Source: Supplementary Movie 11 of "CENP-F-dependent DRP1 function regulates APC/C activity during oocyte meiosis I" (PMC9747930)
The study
The authors remove or overexpress DRP1, best known for mitochondrial fission, in mouse oocytes and test what it does in the cell cycle of meiosis I. Removal is by Trim-Away: TRIM21 plus an antibody against the target protein is injected, and the target is degraded.

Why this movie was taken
It is the control of a pair filmed in nocodazole, a microtubule-disrupting drug. The oocyte received TRIM21 with non-specific IgG, so DRP1 is not targeted. It was also injected with mCherry-securin mRNA, held in milrinone for 2 h, then released to mature in nocodazole. Red is mCherry-securin; its brightness reports the amount of this tagged protein in the cell. One oocyte, one panel, live confocal imaging (×40 objective). The printed clock (h:m) runs from 00:00 to 12:00, counted from nuclear envelope breakdown. Frame interval not stated; no scale bar in the frames.

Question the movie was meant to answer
How does the level of mCherry-securin change over time, if at all, in a control oocyte kept in nocodazole?

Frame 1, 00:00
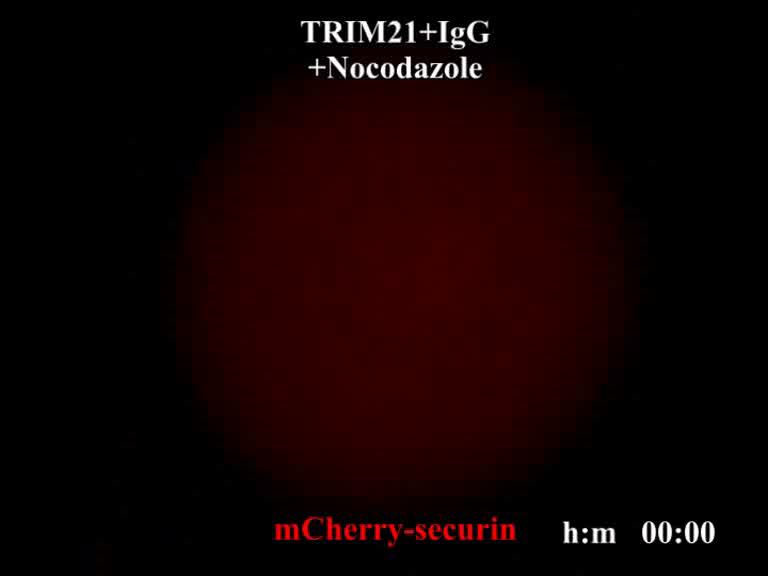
The mouse oocyte has just left prophase I arrest. Milrinone had kept cAMP high and CDK1 off; after release, CDK1-cyclin B1 rose and the nuclear envelope broke down, which is the clock's zero. In normal meiosis I, securin then holds separase inactive, so cohesin keeps the paired chromosomes joined. Its level reflects synthesis against destruction: once kinetochores are attached to the spindle, the spindle assembly checkpoint quiets, APC/C-Cdc20 ubiquitinates securin and cyclin B1, and the proteasome degrades them, leading to anaphase and polar body extrusion. Nocodazole removes the microtubules, so unattached kinetochores should keep producing checkpoint inhibitor and restrain APC/C. Because IgG leaves DRP1 untargeted, this oocyte tests how well that restraint holds, and gives the baseline for DRP1 loss.

At nuclear envelope breakdown the oocyte contains only a little mCherry-securin, a faint signal spread through a single round cell with no sharply bounded nucleus, as expected of a soluble protein after the envelope has opened. The low level probably means that the injected mRNA has had only a few hours of translation, perhaps with APC/C-Cdh1, known to be active in prophase oocytes, removing some of the product. One frame cannot separate these. Chromosomes and microtubules are unlabelled, so checkpoint state must be inferred from securin.

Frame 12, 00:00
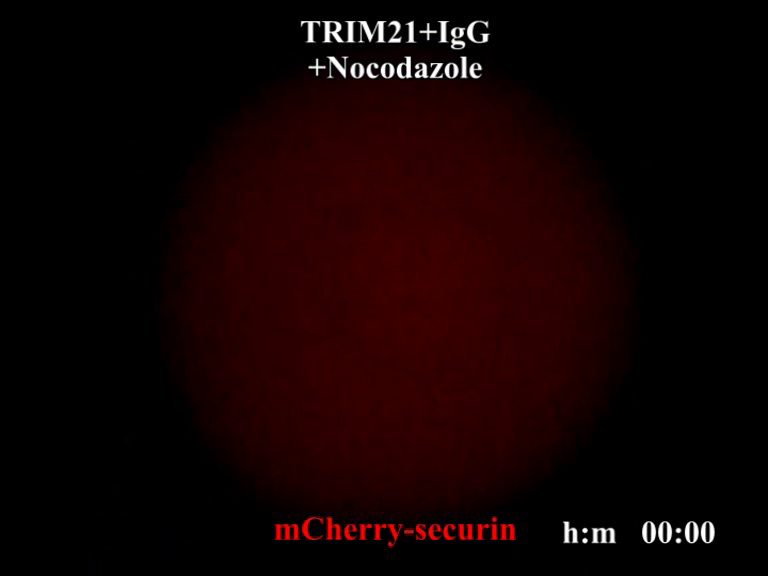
The oocyte has probably already begun to add mCherry-securin. While the clock still reads 00:00, two fresh exposures each come out slightly brighter than the one before, about 5% in all, with the signal still diffuse through one round cell. The step is small, and coarse image compression at the very start could exaggerate it, but translation of the injected mRNA outrunning destruction is the likeliest source.

So small a gain cannot tell us whether the checkpoint is restraining APC/C.

If unattached kinetochores hold APC/C-Cdc20 in check, translation of the injected mRNA should outpace destruction and securin should build up or hold; a sustained fall would suggest that APC/C is escaping restraint.

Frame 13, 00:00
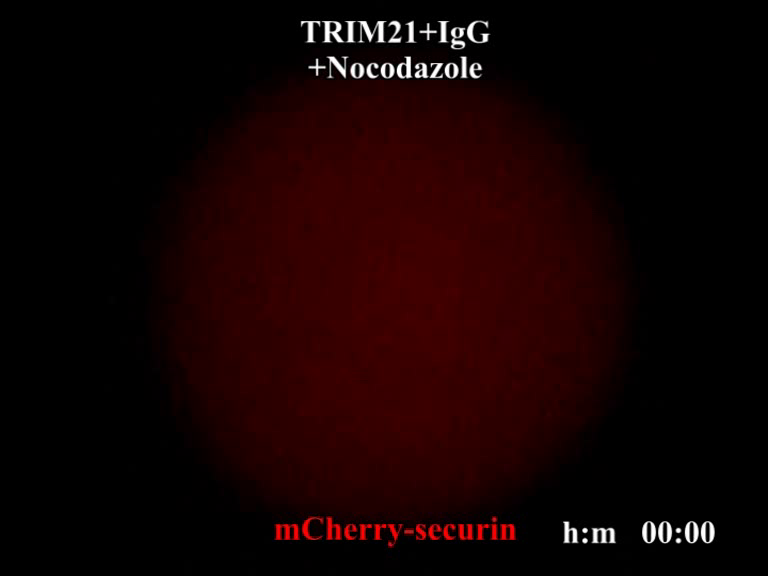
The oocyte gains a little more mCherry-securin: a fresh exposure, still under the 00:00 clock, is about 9% brighter across the cell than the one before, or roughly 15% above the first. The cell has drifted and its rim looks blurrier, so a focus change may contribute, but the summed signal of the whole cell rises as well, which favours more protein over a mere shift in position. The signal stays diffuse, with no sign of an accumulation at the cell margin.

The direction fits ongoing translation with mCherry made earlier still maturing. It says little about the checkpoint, because securin would be expected to build up at this stage whether or not kinetochores were attached.

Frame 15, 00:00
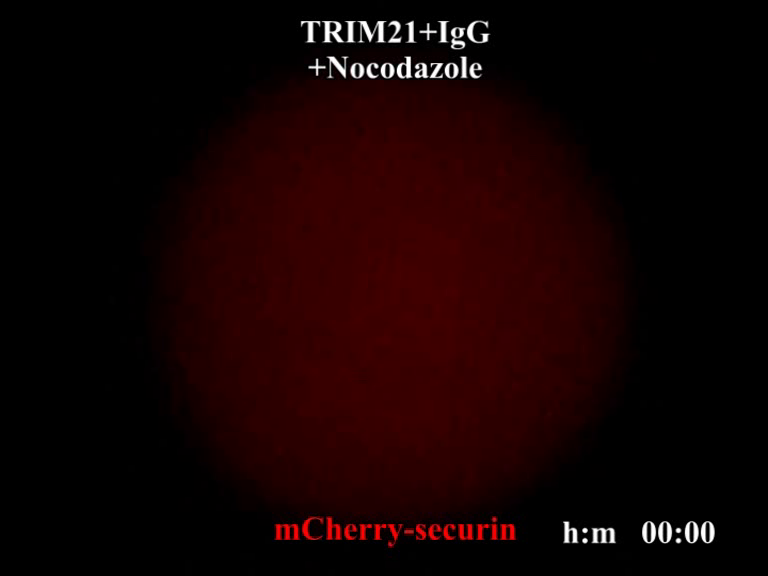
The oocyte shows no further change in mCherry-securin here, because the same exposure is being held: brightness, position and outline all stay the same. The steady signal therefore cannot be read as securin synthesis balancing destruction, or as the checkpoint restraining APC/C. The pool stays small, about 15% above its level in the first exposure, and diffuse through one round cell.

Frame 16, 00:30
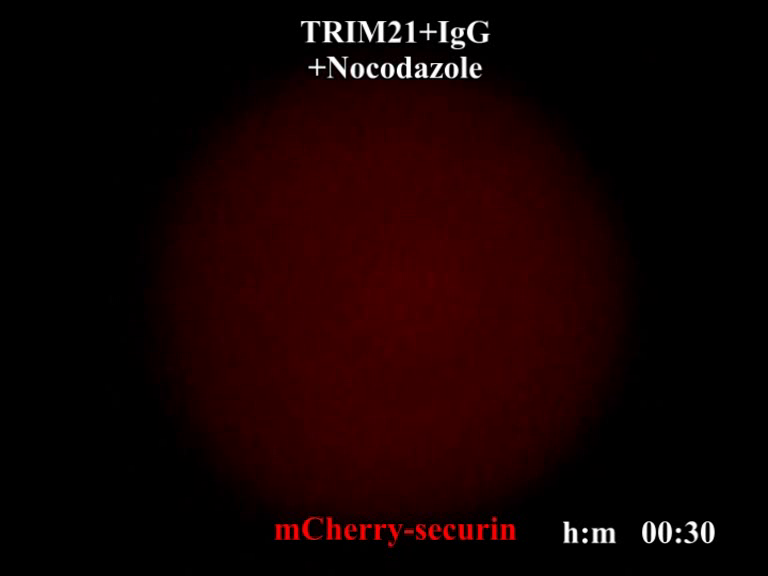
The oocyte is slowly accumulating mCherry-securin: at 00:30 the signal is about 4% above the last exposure and about 20% above the first one, still faint and diffuse throughout one round cell. Synthesis is therefore already outrunning destruction. mCherry also needs time to mature before it fluoresces, so part of this gain is probably protein translated before breakdown, and securin made in these minutes is under-reported.

The rise says little about the checkpoint yet. In untreated mouse oocytes, securin destruction starts about 6 to 7 hours after breakdown (PMC8358270), so no fall would be expected here even without nocodazole. Early in prometaphase, other work finds APC/C-Cdh1 contributing to securin turnover (cited in PMC8280194), which could be slowing accumulation, but this movie cannot show that. CDK1 is probably still rising while unattached kinetochores build up checkpoint signalling. The informative period is still ahead.

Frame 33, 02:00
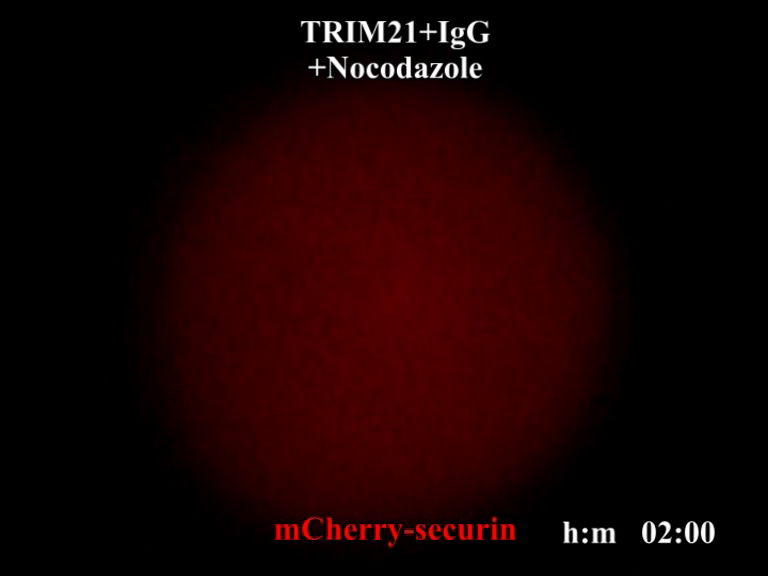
The oocyte continues to accumulate mCherry-securin: the signal climbs in small steps from 00:30 to 02:00, by about a fifth, and is spread through the whole cell, so synthesis keeps outrunning destruction. Ribosomes are probably still translating the injected mRNA, while mCherry made earlier matures and adds to the glow. APC/C activity must be too low to cancel this supply, though it need not be zero. The slightly brighter middle has no sharp boundary and sits a little off the cell's centre; it may reflect cell thickness or cytoplasm poor in organelles, and cannot be called securin gathering at the chromosomes.

The rise fits checkpoint restraint of APC/C-Cdc20 by unattached kinetochores, but does not yet prove it. Untreated mouse oocytes also accumulate securin at this stage, before their kinetochores satisfy the checkpoint, so nocodazole's contribution cannot be separated. The oocyte remains one round cell, with no visible polar body. The stronger test is whether securin keeps building or holds when destruction would normally begin.

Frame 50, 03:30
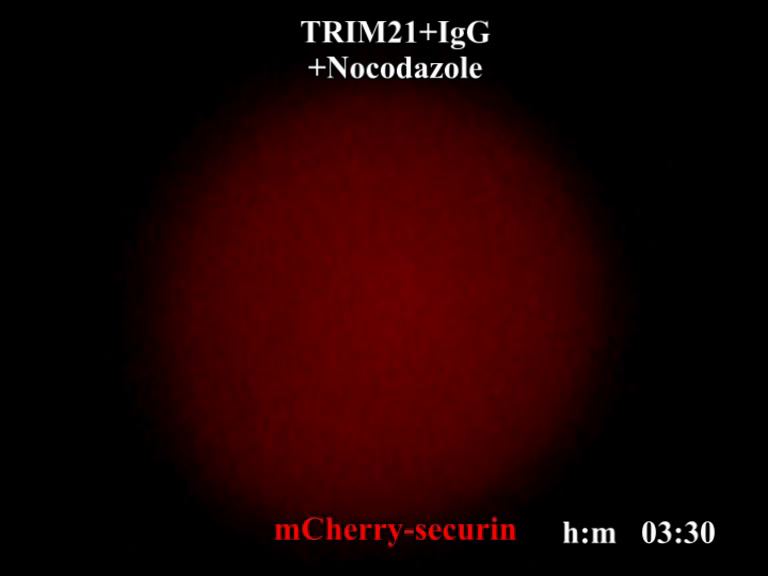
The oocyte keeps building up mCherry-securin at a fairly steady pace: the signal rises with each half-hour step from 02:00 to 03:30, across the whole cell and with no dip, so supply still exceeds destruction. The cell's outline and size barely change while it brightens, which argues for more protein rather than a focus shift. Translation, together with maturation of mCherry made earlier, probably drives the rise. If APC/C-Cdh1 was slowing accumulation just after breakdown, its decline could also help, but this movie cannot show that.

The growing pool adds to the oocyte's own securin, and much of it is probably free rather than bound to separase. The signal remains diffuse and the cell round and undivided, with no sign of anaphase. The rise fits checkpoint restraint, but untreated mouse oocytes commonly still accumulate securin at this stage. The next few hours, when APC/C-Cdc20 would normally start destroying it, are the more telling ones.

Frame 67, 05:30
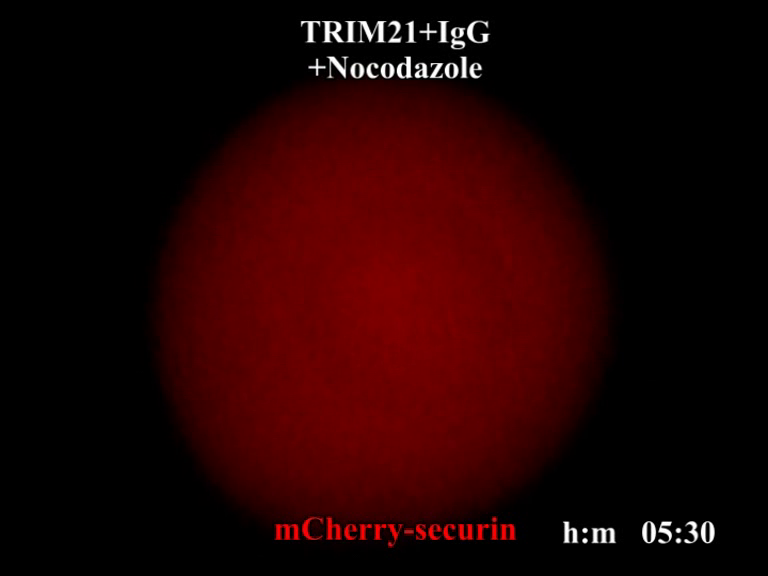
The oocyte is still making mCherry-securin faster than it destroys it: from 03:30 to 05:30 the signal rises modestly across the cytoplasm, with no sustained dip. The cell edge sharpens between 03:30 and 04:00, so a focus change may contribute to that first step; after 04:00 the outline holds while the signal keeps climbing, which supports real accumulation.

The continuing rise is becoming more informative. Other work in mouse oocytes finds that securin in excess of separase can be destroyed from late prometaphase, ahead of the separase-bound pool. Much of this overexpressed securin is probably free, yet no net loss appears, which fits unattached kinetochores keeping APC/C-Cdc20 low. Slow destruction could still be hidden beneath translation and mCherry maturation. The oocyte remains round, with no visible polar body, but untreated oocytes often have not divided by now either. Continued accumulation or a plateau over the next few hours would be stronger evidence for checkpoint restraint.

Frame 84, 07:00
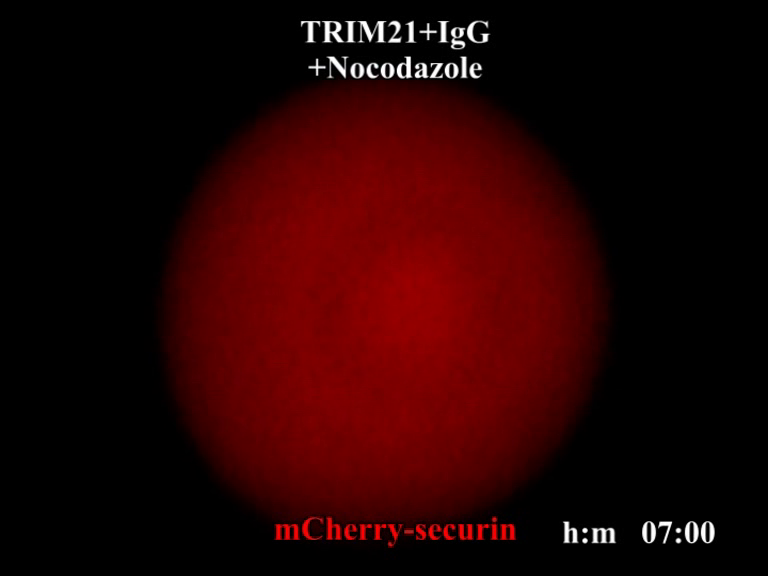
The oocyte is still accumulating mCherry-securin seven hours after envelope breakdown: the signal rises by about 16% from 05:30 to 07:00 across the cytoplasm, with no sustained dip, so synthesis and mCherry maturation still outweigh destruction. In untreated mouse oocytes securin destruction starts about 6 to 7 hours after breakdown (PMC8358270), as APC/C-Cdc20 switches on. Continued gain in nocodazole therefore strengthens the case that unattached kinetochores are restraining it, although normal timing varies and no drug-free oocyte is shown here.

The central glow has become a more compact domain, slightly off the cell's centre and rimmed by slightly dimmer cytoplasm, which cell thickness alone would not produce. Soluble securin probably fills an organelle-poor region, perhaps around the chromosomes, where there is more cytosol per volume, while organelles crowd around it and exclude the protein. A change in focal plane could also make it clearer, and with chromosomes unlabelled it cannot be called chromosome binding. The oocyte stays round, with no visible polar body.

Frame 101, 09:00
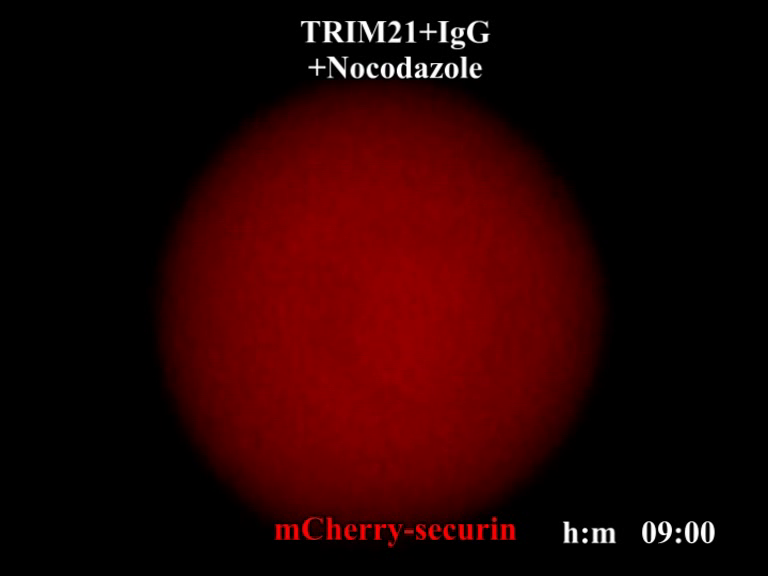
The oocyte is holding its mCherry-securin through the window when untreated mouse oocytes usually destroy most of theirs, a loss that takes 2 to 3 hours (PMC8358270). The signal gains only slightly up to about 07:30, then creeps up a further 2% or so to 09:00, with no sustained fall. This is the strongest support so far that unattached kinetochores are keeping APC/C-Cdc20 low. The slowing gain could mean that the injected mRNA is wearing out, or that slow APC/C-driven destruction now roughly balances synthesis; photobleaching could also hide a small rise. The movie cannot separate these, so restraint need not be complete.

The off-centre glow stays compact through 08:00, then spreads and loses contrast by 08:30 without disappearing; the dimmer cytoplasm at its side remains. It is therefore probably a persisting region of organelle-poor cytoplasm that has loosened or slipped partly out of the focal plane. No polar body is visible, but that is weak evidence because a cell without a spindle may fail to divide anyway.

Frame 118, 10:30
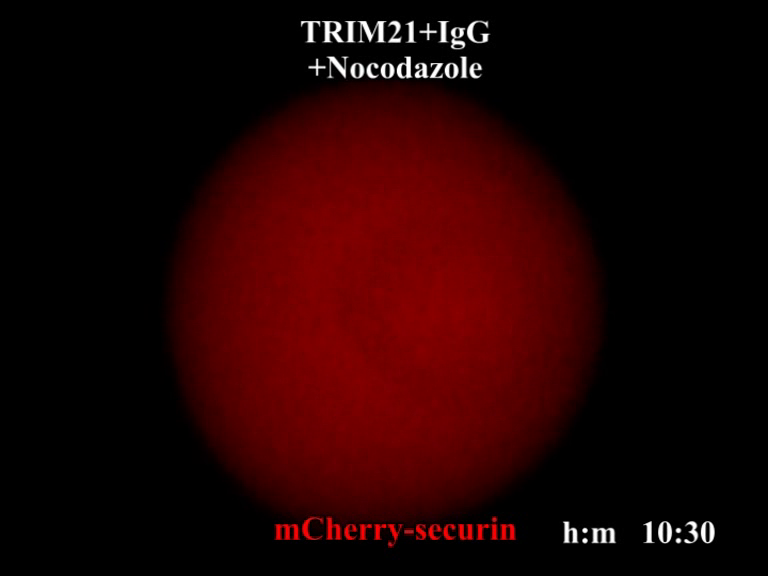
The oocyte has passed its mCherry-securin peak and is now losing a little: the signal is nearly level to 09:30, then dims through 10:00 to 10:30, ending about 10% below its 09:00 level. Most of the pool remains, unlike the steep loss typical of untreated mouse oocytes approaching anaphase. Unattached kinetochores are therefore probably still restraining APC/C-Cdc20, though perhaps incompletely. In other mouse oocytes arrested in nocodazole, tagged securin still declines slowly, though only from about 13 hours after breakdown (PMC8280194), so a leak here would be early; it would show once translation of the injected mRNA wanes. Photobleaching, or a focus change suggested by the slightly narrower outline, could also produce so small a drop.

The bright cytoplasmic domain is moving off-centre: it lay about a fifth of the cell's radius from the centre at 09:00 and about a third by 10:30, with a dimmer crescent on its inner side. The pair probably marks an organelle-poor region, perhaps holding the chromosomes, with organelles packed behind it. In other work actin pushing on surrounding mitochondria moves the mouse meiotic spindle toward the cortex (PMC6959240), and such a force might act here without microtubules. Rotation of the cell could look similar, and chromosomes are unlabelled, so this is a guess.

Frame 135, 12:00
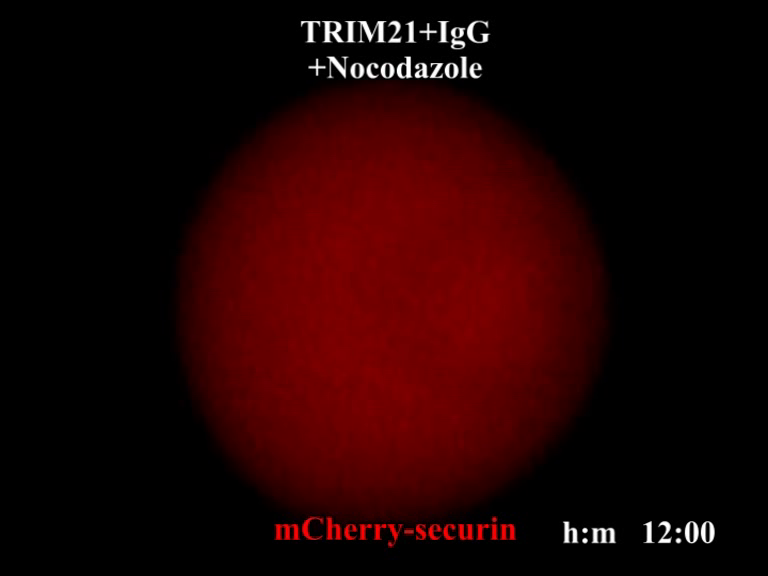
The oocyte ends twelve hours in nocodazole with most of its mCherry-securin intact. The signal slips by about another 4% from 10:30 to 11:30, with no sudden drop; the last image is then held, so the flat signal at 12:00 is not a second plateau. A normal anaphase would clear most securin within a few hours, so unattached kinetochores are probably still restraining APC/C-Cdc20. The slow loss could be leaky APC/C activity outpacing waning translation, but photobleaching or a change of focal plane, suggested by the slightly smaller outline, could account for it too. Over the whole movie, securin climbed for about eight hours, levelled off, then declined slightly, which gives the baseline for DRP1 loss.

The bright cytoplasmic domain keeps moving outward, from about a third to about half of the cell's radius by 11:30, with the dimmer crescent following on its inner side. The steady course favours one lasting structure moving toward the cortex, perhaps the chromosomes with the organelle-poor cytoplasm around them driven by actin, though cell rotation could contribute and its identity remains unknown.

The cell is still round, with no visible polar body, but this says little: without spindle microtubules, division can fail even if APC/C is active, so securin retention is the better evidence of restraint.

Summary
Securin holds separase inactive, so cohesin keeps paired chromosomes joined. Its level reflects translation against destruction by APC/C and the proteasome. Nocodazole removes microtubules, so kinetochores cannot attach and should keep the spindle assembly checkpoint restraining APC/C-Cdc20.

This oocyte began at envelope breakdown (00:00) with little mCherry-securin. The pool grew from the first exposures: about 20% brighter by 00:30, 45% by 02:00, 80% by 03:30 and about 2.5 times the start at 07:00. Translation of the injected mRNA, helped by mCherry maturation, was outpacing destruction. Gain slowed after about 07:30, the level peaked near 08:30 to 09:00, then slipped about 13% by 11:30, staying more than twice the start. Untreated mouse oocytes begin destroying securin about 6 to 7 hours after breakdown and take 2 to 3 hours (PMC8358270), so its retention here fits lasting checkpoint restraint. Meanwhile a bright cytoplasmic domain near the cell centre moved outward to about half the cell's radius. The cell stayed round, though losing the spindle could by itself block division. Checkpoint proteins and chromosomes were not seen.

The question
In this control oocyte, mCherry-securin rose for about eight hours, levelled off, then declined slightly without the steep fall of normal anaphase. The movie answers the time course clearly for this one cell: compare 00:00 (faint), 03:30 (brighter), 07:00 (near the highest) and 12:00 (a little dimmer than 07:00, still far above the start). The exact peak and the size of the late loss are less certain, because focus drift and photobleaching could contribute, and exposures are not perfectly locked to the printed clock. This movie alone only partly supports the cause. The study's drug-free IgG oocyte helps: its securin peaked near 06:45 and lost about two thirds by 08:45. In the paired DRP1-depleted oocyte in nocodazole, securin peaked near 06:00 and lost about 40% by 09:00, so DRP1 loss seems to weaken the restraint, on one cell each.

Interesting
1. Securin slips slowly after about 09:30. APC/C may leak through the checkpoint as translation wanes; other nocodazole-arrested mouse oocytes declined only from about 13 hours (PMC8280194). Against a general leak, tagged cyclin B1 keeps rising past 10:30 in the study's matching nocodazole control. Confidence is low, since bleaching or drift could explain it. Test: film destruction-resistant securin alongside, add a proteasome inhibitor, or block translation and measure the decay rate.

2. The bright domain lies about a sixth of the radius off-centre at 07:00 and about half at 11:30, with a dimmer crescent following it. It is probably organelle-poor cytoplasm filled with soluble securin, perhaps around the chromosomes and pushed by actin without microtubules. Confidence is moderate that one structure moves, low for its identity; cell rotation is an alternative. Test: label DNA and mitochondria, take full z-stacks, compare free mCherry, and block actin.

3. Accumulation shows no clear lag: securin rises at a roughly steady pace from breakdown to about 07:00. If APC/C-Cdh1 destroys early product, its effect is too small to see here beside translation and mCherry maturation. Confidence is low to moderate. Test: deplete Cdh1, or express a Cdh1-insensitive securin mutant and compare early slopes.

